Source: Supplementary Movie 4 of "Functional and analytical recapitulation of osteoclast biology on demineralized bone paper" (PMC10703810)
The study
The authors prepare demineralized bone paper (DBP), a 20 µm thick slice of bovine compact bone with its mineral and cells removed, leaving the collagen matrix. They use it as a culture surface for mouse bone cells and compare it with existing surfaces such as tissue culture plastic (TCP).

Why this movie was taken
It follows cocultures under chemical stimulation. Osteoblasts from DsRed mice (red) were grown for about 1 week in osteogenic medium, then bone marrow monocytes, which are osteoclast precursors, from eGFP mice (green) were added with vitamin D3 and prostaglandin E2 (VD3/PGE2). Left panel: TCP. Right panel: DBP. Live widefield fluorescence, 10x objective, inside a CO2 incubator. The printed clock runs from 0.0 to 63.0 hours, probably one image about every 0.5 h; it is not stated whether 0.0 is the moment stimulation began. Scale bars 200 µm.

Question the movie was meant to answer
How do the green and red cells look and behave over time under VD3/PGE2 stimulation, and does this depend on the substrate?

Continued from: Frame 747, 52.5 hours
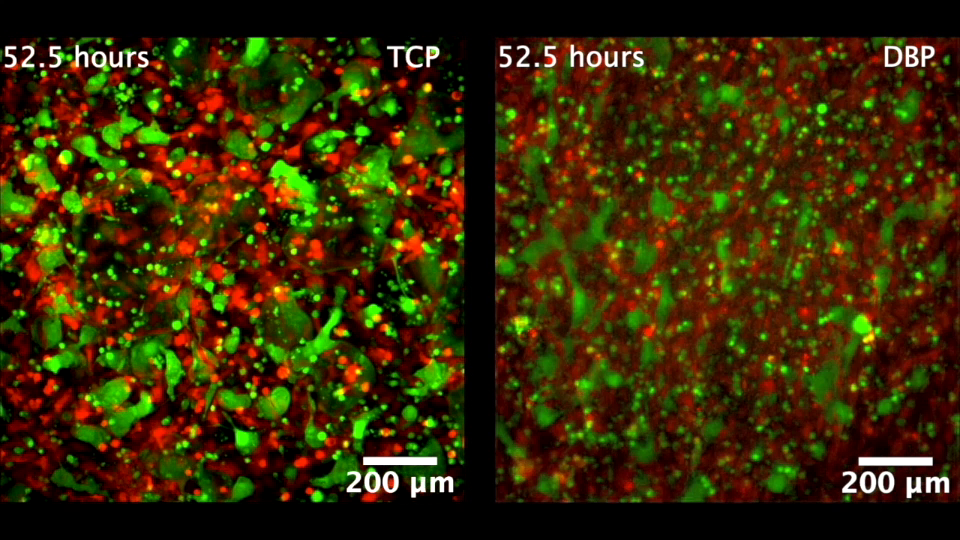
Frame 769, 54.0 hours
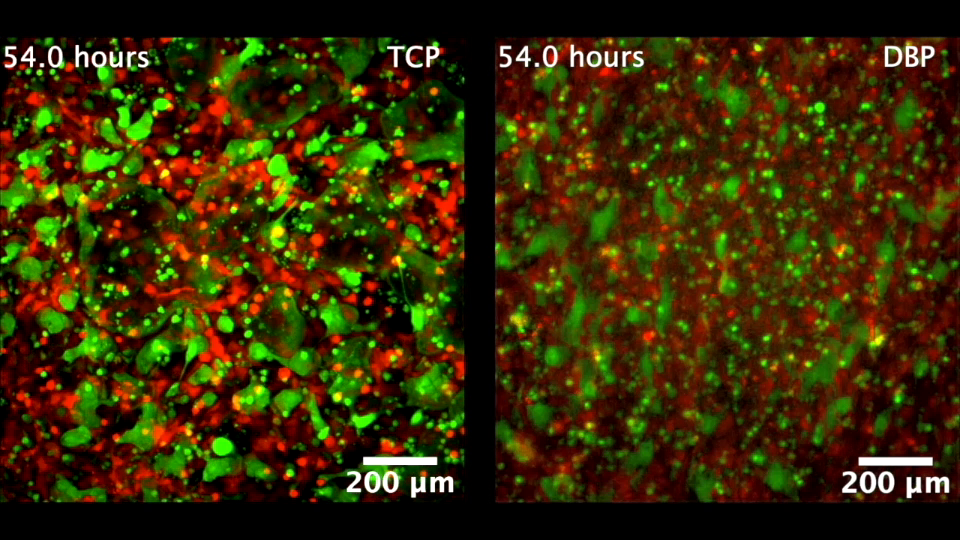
Flattening is gaining ground on TCP, where several enlarged cells now look like mature osteoclasts: broad, very thin and rounded at the margin. The disc near the top widens to roughly 280 µm, with DsRed bodies visible within its outline. Near the upper right edge, a cell that is already broad keeps most of its cytoplasm in a thick lower band at 53 hours and fills out into a more evenly spread sheet by 53.5–54, too fast for new growth, so probably actin-driven redistribution. The largest sheet, left of centre, gains a thick left margin by 54 hours, and a bright armed cell at its lower right edge becomes continuous with it between 53 and 54, a fusion candidate. The sheet right of centre keeps its curved lower margin, implying stable peripheral adhesion.

Motile cells still work around these sheets. The elongated neighbour of the smaller disc narrows, pulls free by 53.5 hours, then becomes compact and angular; another cell slides along the disc's edge, and neither visibly fuses with it. The ragged bright body frays and narrows, leaving separate rounded bodies by 54 hours, which suggests retraction, perhaps dying or parting cells.

On DBP, the branched shape resolves into separate bodies, favouring contact over fusion. A bright compact cell dwindles by 54 hours, through spreading, detachment, death or focus.

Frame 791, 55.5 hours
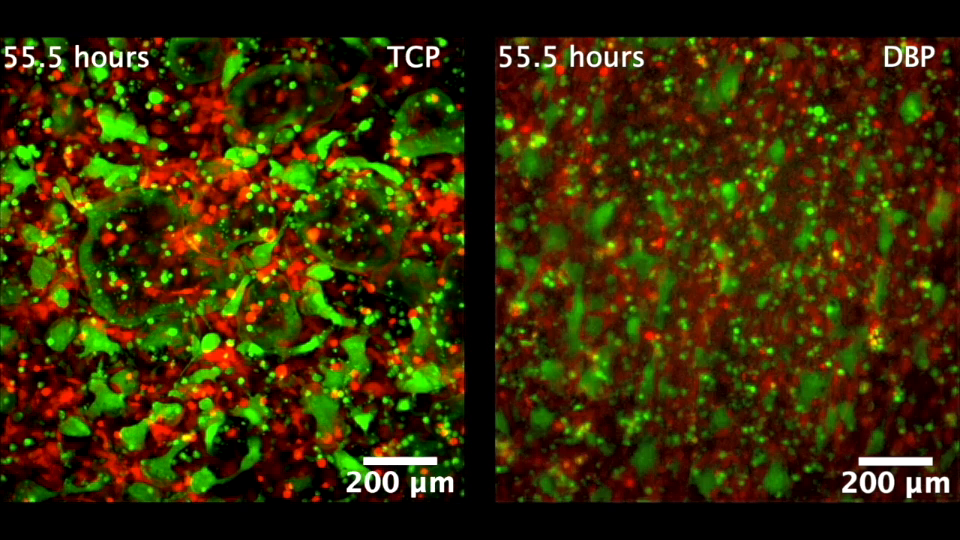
The largest TCP cells now look still more like mature osteoclasts, each reorganizing into a thin sheet bounded by a thicker peripheral band. The clearest is the sheet left of centre, which has stayed one body since about 45 hours: its thickened left margin becomes a continuous curved band by 54.5–55, enclosing more than 300 µm. The sheets near the top, upper right and right of centre also develop clearer rims, and the disc touching the largest sheet shows its own margin, so the two remain distinct. Because eGFP fills the cytoplasm, a brighter rim probably means thicker cytoplasm there; in other cultures, osteoclasts on glass carry a podosome belt at this position (PMC5979552). Their size suggests earlier fusion, but no merger is clear in this interval.

Smaller cells remain motile around them. One draws out a long tail by 55 hours that is gone by 55.5, while narrow cells lie along the smaller disc's lower edge without clearly joining it.

On DBP, elongated cells persist along the osteoblast axis, but no comparable ring appears. Human osteoclasts on pure collagen membranes also lack organized actin rings (PMC8424427), so adhesion may be organized differently on collagen, though haze could hide thin margins.

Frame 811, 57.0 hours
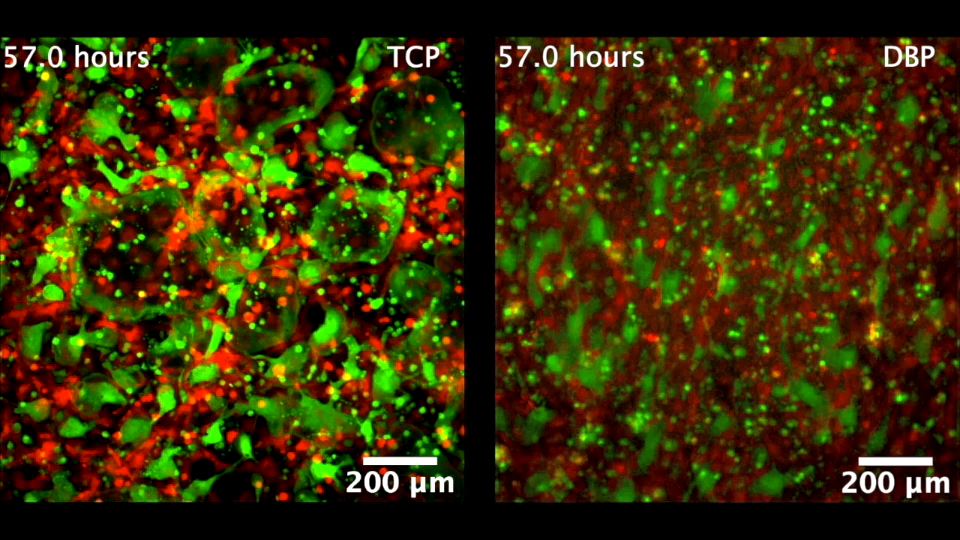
The osteoclast-like sheets on TCP are not in a fixed end state: individual cells spread or pull in within an hour, probably as their peripheral actin belts expand or contract. Near the upper right, the cell with a thick rim thins into a smooth disc roughly 250 µm wide by 57 hours. The sheet right of centre does the opposite, brightening and tightening into a smaller, straighter-sided shape from 56.5 hours, as a tensed, thickening cell would. The sheet near the top gathers its cytoplasm into a broad band along one side, while the largest sheet, left of centre, persists with a less even rim.

The disc beside the largest sheet now joins the rimmed cells: by 56.5 hours its cytoplasm gathers into a ring about 200 µm wide around DsRed osteoblasts, whose mixed signal fits overlap. The smaller disc below it also keeps a curved margin. A small dim disc becomes distinct below the contracting sheet. None shows a clear merger.

On DBP, a faint curved eGFP outline appears toward one side at 56.5 hours, possibly a first ring-like sheet, or simply neighbouring elongated cells.

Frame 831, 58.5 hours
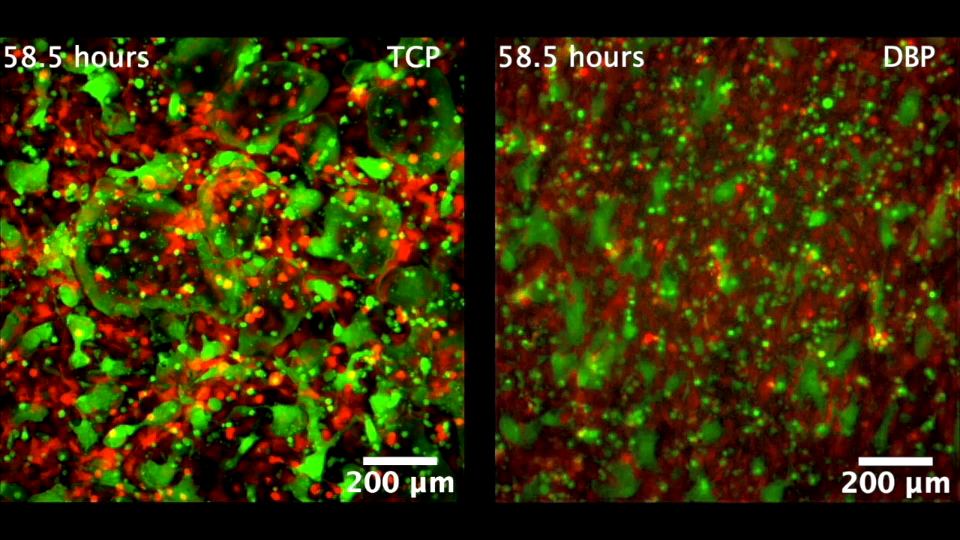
The largest osteoclast-like cell on TCP has rebuilt its periphery, which shows that these sheets can recover an even rim as well as lose one. The irregular left margin fills in by 57.5 hours, and by 58 a smooth, thick eGFP band encloses most of the cell, now roughly 350 µm across. Redistributed cytoplasm and a reassembling peripheral actin belt would explain this speed; no merger is needed. The sheet near the top also gains a more complete rim, and by 58.5 hours the ring beside the largest cell is better outlined. Their margins touch or overlap but remain traceable, so fusion is not evident.

The contracting sheet right of centre gathers bright cytoplasm at one side by 58.5 hours, although an overlapping neighbour could look similar. Above the largest cell, a motile cell broadens around a rounded DsRed body, suggesting overlap or perhaps uptake of a dying osteoblast.

On DBP, the faint curved outline breaks into separate elongated bodies by 58 hours, making my ring-like sheet interpretation unlikely.

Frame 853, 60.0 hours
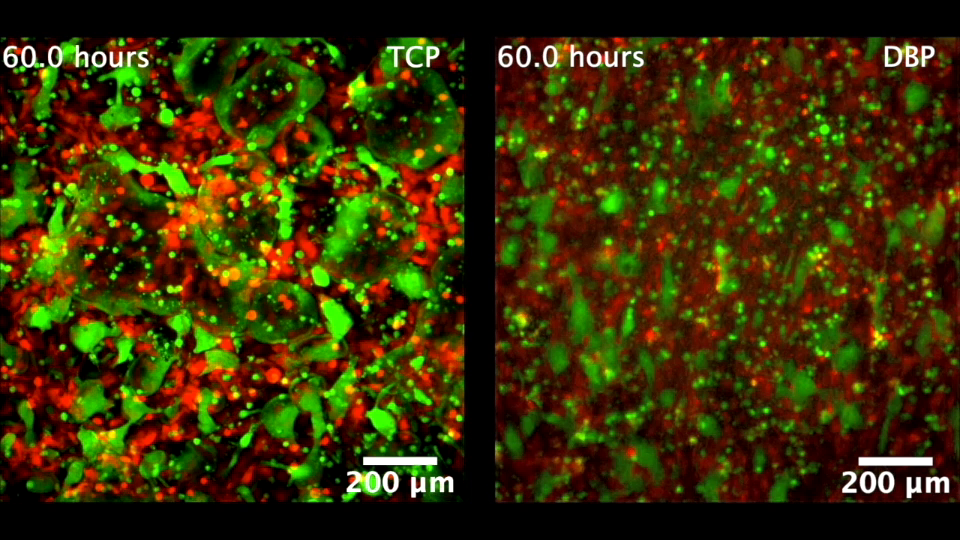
The osteoclast-like cells on TCP keep reorganizing, and rims come and go independently in neighbouring cells, suggesting that adhesion is controlled locally in each cell. The largest sheet, left of centre, loses much of its thick left band by 60 hours, although its lower margin remains traceable; its restored rim was therefore temporary. Meanwhile the sheet near the top gains a smooth, nearly complete ring about 250 µm across, and another sheet widens beside it. Below the central ring, the smaller disc, followed since 51.5 hours, moves sideways and sharpens its curved margin by 59 hours, then draws into a rounder shape about 170 µm wide by 60. The small dim disc to its right instead gathers into a compact, bright body, consistent with actomyosin contraction.

Smaller cells stretch along sheet edges without clearly joining them. The motile cell above the largest sheet becomes a long strip, with rounded DsRed bodies seemingly beside it, favouring overlap over the uptake I suggested.

On DBP, cells change modestly, and haze still prevents judging whether thin rims are absent.

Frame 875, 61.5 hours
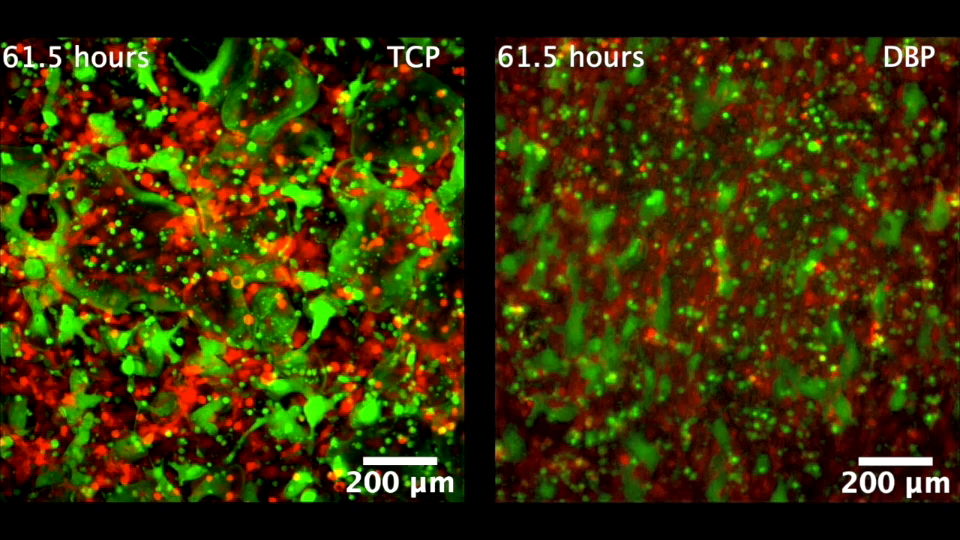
The TCP osteoclast-like cells are again changing outline one by one, and contraction is now conspicuous among the smaller sheets. The disc below the central ring narrows from roughly 170 to 110 µm by 61 hours and loses its smooth margin by 61.5, probably as its peripheral adhesions release and actomyosin pulls it in. The ring above it does the reverse, thinning until its margin is only faintly traceable. The upper right sheet dims, through thinning or retraction, while the near-top ring persists.

The largest sheet regains a thicker left and lower margin by 61.5 hours. A broad neighbour curving around a gap now appears continuous with that margin, a new fusion candidate, although overlap would look the same without nuclei. Right of centre, two compact bright cells press together at 61 hours with a dark seam between them, then part by 61.5, so close contact again does not mean fusion.

On DBP, broad and elongated cells shift modestly, with no clear ring.

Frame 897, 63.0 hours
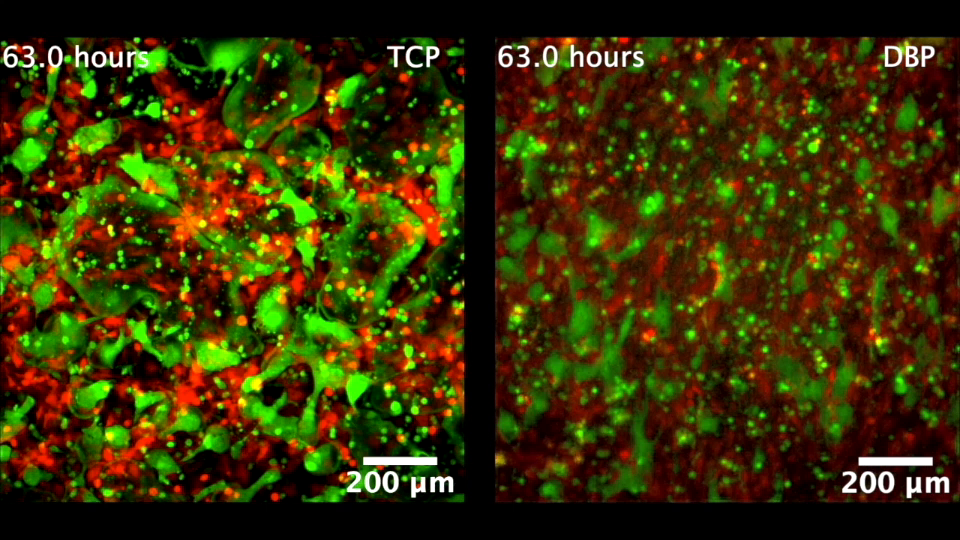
The TCP osteoclast-like cells end the movie still cycling between spreading and contraction, so mature shape here is a dynamic balance between peripheral adhesion and actomyosin tension. The disc below the central ring finishes pulling in, brightening into a compact oval roughly 100 µm across by 62.5–63 hours. The sheet right of centre does the reverse: its cytoplasm leaves the thick left side, and by 63 hours a curved band marks its opposite margin, so its earlier contraction was reversible. The near-top ring persists.

The broad neighbour I proposed as fusing with the largest sheet separates from it by 63 hours, favouring overlap or contact. Lower down, a cell broadens by 62 hours, extends arms and, with neighbours, encircles a dark gap by 63, perhaps displacing osteoblasts; whether they fused is unresolved.

On DBP, a few cells elongate or branch, but no ring forms visibly. Substrate thus appears to affect shape and spreading, although haze limits the comparison and osteoclast identity or resorption was not tested here.

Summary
Osteoblasts stimulated with VD3/PGE2 are known to raise RANKL and, with M-CSF, drive monocytes to fuse into osteoclasts; the movie shows only the cell-shape outcome. At 0 hours, eGFP monocytes were small and round over DsRed osteoblasts on both surfaces. A few looked enlarged by 16 hours, and broad, armed cells stood out on TCP by 24–32 hours. Between 39.5 and 40 hours the TCP record breaks: many small cells vanish, focus changes and large cells cannot be matched, while DBP runs on. Later TCP times may therefore not match DBP exactly. On TCP, motile cells touched and parted repeatedly, but two bodies became one thin sheet by 45 hours that stayed one, widened to about 300 by 400 µm by 51 and gained a thick rim by 54.5. Other sheets followed from 48–49.5 hours, and by 55–57 several were rimmed and 200–350 µm wide, resembling mature osteoclasts. Until 63 hours, these sheets lost and rebuilt their rims or contracted, probably through changing adhesion and actomyosin tension. On DBP, large eGFP bodies multiplied steadily but stayed mostly 80–90 µm long, compact, elongated or branched. Many small monocytes remained on both surfaces, so differentiation was uneven.

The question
The movie answers this partly. Under stimulation, monocytes on both surfaces progress from small and round (0 hours) to a mixture with enlarged cells (40 hours). Substrate goes with different shapes: TCP carries large, rimmed, changeable sheets (57 and 63 hours), whereas DBP carries smaller cells and no persistent ring. Where DBP cells elongate from 48 hours, more than half lie near one axis. Haze could hide thin margins on DBP, but in the study's withdrawal movie, where DBP is sharper, osteoclasts are again compact and ringless while TCP holds giant rings. In other work, osteoclasts on glass were two to three times larger than on bone or dentin (PMC11431296). DsRed osteoblasts form a more continuous, somewhat aligned layer on DBP. The patchier TCP layer appears in one step at the 40-hour break, so it cannot be read as gradual loss. Only one field per surface is shown, with no unstimulated control. Fusion, osteoclast identity and resorption remain untested here, as does VD3/PGE2's specific contribution.

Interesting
1. Sheet rims on TCP disappear and return within hours, out of step between neighbours (54–63 hours). This suggests locally controlled adhesion belts. I am confident of the shape cycling but only moderately of the mechanism. Live actin imaging with myosin or Src inhibition would test it.

2. Most contacts end in separation, as with the lobed TCP cell at 46–49 hours, yet a few pairs become one lasting sheet, as at 43.5–45 and 49–49.5 hours. Contact alone may be insufficient, with fusion competence limiting. Some partings, such as the bridged cell at 42–44 hours, could instead be fission, which osteoclasts perform through thin bridges (PMC3349023). I am fairly sure of the joins and partings as shapes, not as membrane events. Nuclear labels, two-colour monocytes with cytoplasm-mixing assays, and DC-STAMP loss would test this.

3. A gap in the DsRed layer opened on TCP at 27 hours where a large eGFP cell had just lain, and filled within about four hours. Large cells may push osteoblasts aside, or osteoblasts may retract on contact, as reported through Semaphorin 4D (PMC5482063). My confidence is low, because across the field dark areas were not concentrated around large eGFP cells. Tracking osteoblasts beside marked osteoclasts, with Semaphorin 4D blocked and death dyes present, would separate these.

